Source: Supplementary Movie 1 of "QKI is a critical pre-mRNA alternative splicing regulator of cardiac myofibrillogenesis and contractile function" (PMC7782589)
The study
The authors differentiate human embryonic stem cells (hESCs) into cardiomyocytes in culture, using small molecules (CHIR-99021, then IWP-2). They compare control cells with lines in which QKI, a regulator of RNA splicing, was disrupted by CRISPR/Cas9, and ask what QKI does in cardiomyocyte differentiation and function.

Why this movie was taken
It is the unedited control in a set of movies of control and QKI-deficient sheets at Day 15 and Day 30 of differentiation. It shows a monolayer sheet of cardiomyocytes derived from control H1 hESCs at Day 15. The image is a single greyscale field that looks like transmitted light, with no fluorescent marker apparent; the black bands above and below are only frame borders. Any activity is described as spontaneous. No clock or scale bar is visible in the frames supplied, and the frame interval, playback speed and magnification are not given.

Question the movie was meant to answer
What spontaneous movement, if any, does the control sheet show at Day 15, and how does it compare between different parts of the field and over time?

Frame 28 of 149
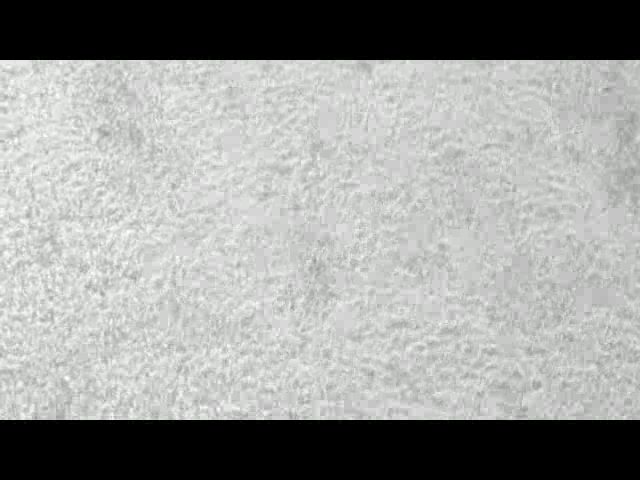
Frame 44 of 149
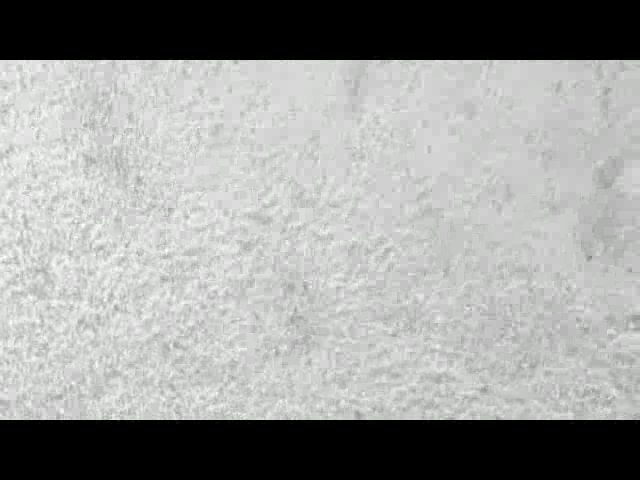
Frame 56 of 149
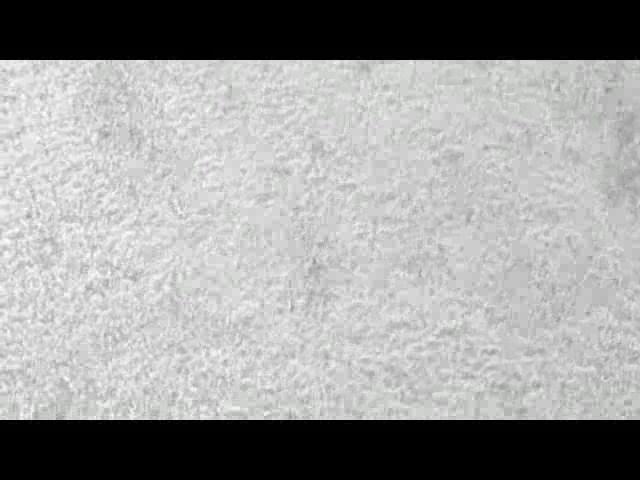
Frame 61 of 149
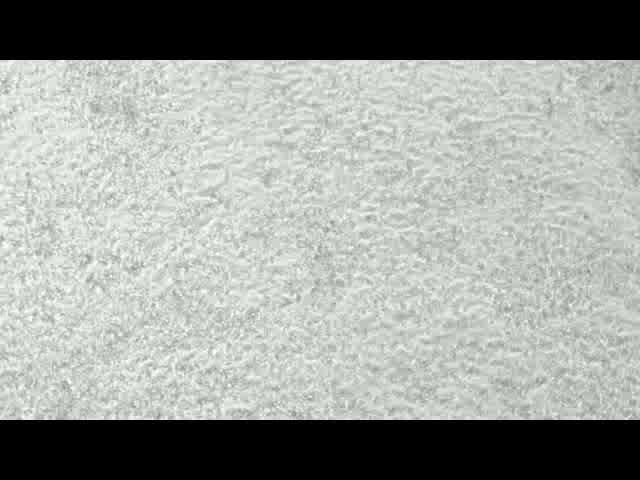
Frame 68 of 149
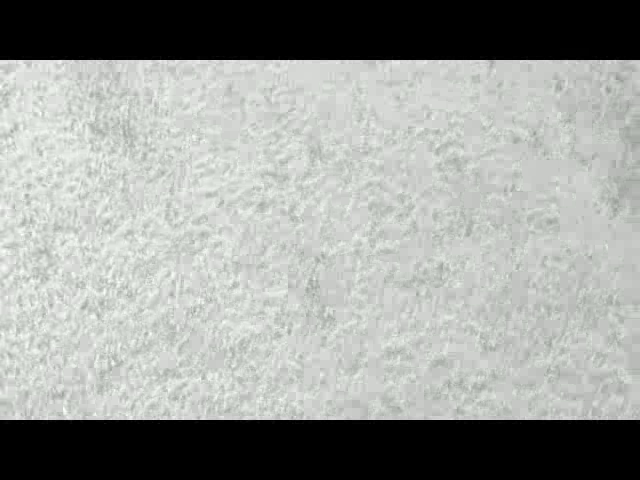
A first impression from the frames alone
Relaxation has a slow shoulder before a fast recoil, and recurs every beat. Seen: after the centre turns (near frames 17, 45, 73, 101, 129), tissue eases back slowly or only creeps, then all regions recoil faster (about frames 26-28, 54-56, 81-83, 110-113, 137-141). The near edge and opposite flank recoil briefly before creeping. Known: isolated cardiomyocytes usually relax with a slowing, roughly exponential tail rather than a late acceleration. Inference: the far side may still be shortening while near tissue has begun to relax, so regions pull against each other until the last one lets go. Slow calcium removal in immature cells, or a second weaker contraction outside the field, could also produce it. A tug-of-war between regions would make the shoulder a property of the tissue, not of the cells, which matters when scoring relaxation in QKI-deficient sheets.

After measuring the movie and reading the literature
Heart-cell sheet relaxes in two steps each beat
In one beating sheet of human stem-cell-derived heart cells, every patch measured lengthens in two steps after each contraction, and the second step sweeps across the view in the same direction as the contraction did; that neighbouring patches pulling on each other cause this is likely but untested.

What causes the two-step relaxation is untested: these files hold no calcium, force or single-cell data. What can be seen is the movement of one control sheet over five beats.

Each beat carries the tissue 60-80 pixels toward the near edge and back. The first reader saw the return begin as a creep and end as a fast recoil, and that is real once 25 repeated frames are removed. The near edge recoils at 2.8 px/frame, slows to 2.1 and then reaches 10. The centre creeps and then moves at 11. The far edge has only a shallow dip (four clean beats).

The sharper question was whether each patch simply lengthens smoothly while bulk motion makes the shoulder. It does not. Without any smooth model of the field, lengthening has two steps in 15 of 15 region-beats, one beat needing light smoothing. Shortening and late lengthening both run from near to far in 5 of 5 beats, taking 2.7-3.6 and 2.1-2.6 unique frames over 244 pixels. Early lengthening is two to three times larger at the far side.

The reading I favour, at about 60%, is a wave of contraction and then of relaxation entering from beyond the near edge. Later-contracting tissue past the far edge stretches the field early, and release of the tissue that contracted first carries it back. That keeps the reader's tug-of-war but reverses who lets go first. A simple chain of smoothly relaxing elements gives this order of strains when activation travels.

Several results cut against it. Early lengthening also runs near first, in 1.1-1.4 frames, as slow-then-fast relaxation inside the cells might; my smooth-field fit had wrongly suggested otherwise. The model overshoots and stretches too much. At the near edge the pause is a stall rather than clear re-shortening. Blur suggests out-of-plane motion, so the 16% shortening may be inflated.

No other movie confirms the travelling pattern. The Day-30 control shows stepped displacement and the rescued sheet a weak step. A front-order test there gave opposite signs and failed on the main movie, so it settles nothing. QKI-deficient sheets move too little.

The source paper reports no relaxation measurement in the parts examined. Two relaxation peaks and travelling relaxation in such sheets are published, and stretch of early-activated wall is established in asynchronous hearts. What is added is one sheet in which local strain itself is two-step and its late phase follows the contraction's direction.

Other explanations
1) Intrinsic two-phase relaxation in the cells (slow cross-bridge detachment then sarcomere give; calcium removal). For: strain itself is two-step in 15 of 15 region-beats, both phases run near first, and myofibrils relax this way (PMC7932984). Against as sole cause: early phase is 2-3 times larger at the far side, and the early delay is about half that of the late front. Not excluded; it could also act together with the wave. About 22%.
2) A second weak contraction outside the field, or passive recoil of a loosely attached sheet. For: source tissue unseen. Against: late lengthening follows the direction of contraction with a similar delay in 5 of 5 beats. About 10%.
3) Imaging artefact. Repeats removed; rolling shutter not supported (slope -0.09% per px/frame2). Blur near frames 15-17 suggests out-of-plane motion, so 16% may include foreshortening of unknown size. About 8%.

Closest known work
Nearest: PMC7511828 (passages opened), motion vectors in human iPSC cardiomyocyte sheets. Same: two relaxation speed peaks per beat, relaxation waves spreading from the paced site, suggestion that the centre is passively stretched. Differs: fast before slow, calcium-handling explanation, motion speed rather than local strain in the passages read. Left as new: local strain in an unpaced sheet is itself two-step, slow displacement first, with the late phase following the contraction's direction (5 of 5 beats, one sheet).
PMC4512705 (passages opened) and PMC10716988 (passages opened): early-activated heart wall shortens and is then stretched, late-activated wall is pre-stretched (PMC4512705). Same mechanics, whole heart.
PMC7932984 (passages opened): slow then fast relaxation in myofibrils, citing the frog-muscle tension shoulder; basis of the main rival.

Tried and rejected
Repeated frames, rolling shutter and whole-image motion as causes. Fixed-pattern test for image stabilisation was uninformative. My earlier statement that early lengthening runs the opposite way, from the smooth-field fit, is withdrawn: raw windows show near first. My earlier 'same delay exactly' is withdrawn: 2.7-3.6 against 2.1-2.6 frames. The order test in Movies 4 and 8 failed its positive control. Lenient regional scoring in Movies 4 and 8 is not relied on. Checks failed part-way; a check's tracks were saved and analysed later, a check's timing step re-run in a check. In a check 'beat 4' is the movie's fifth beat.

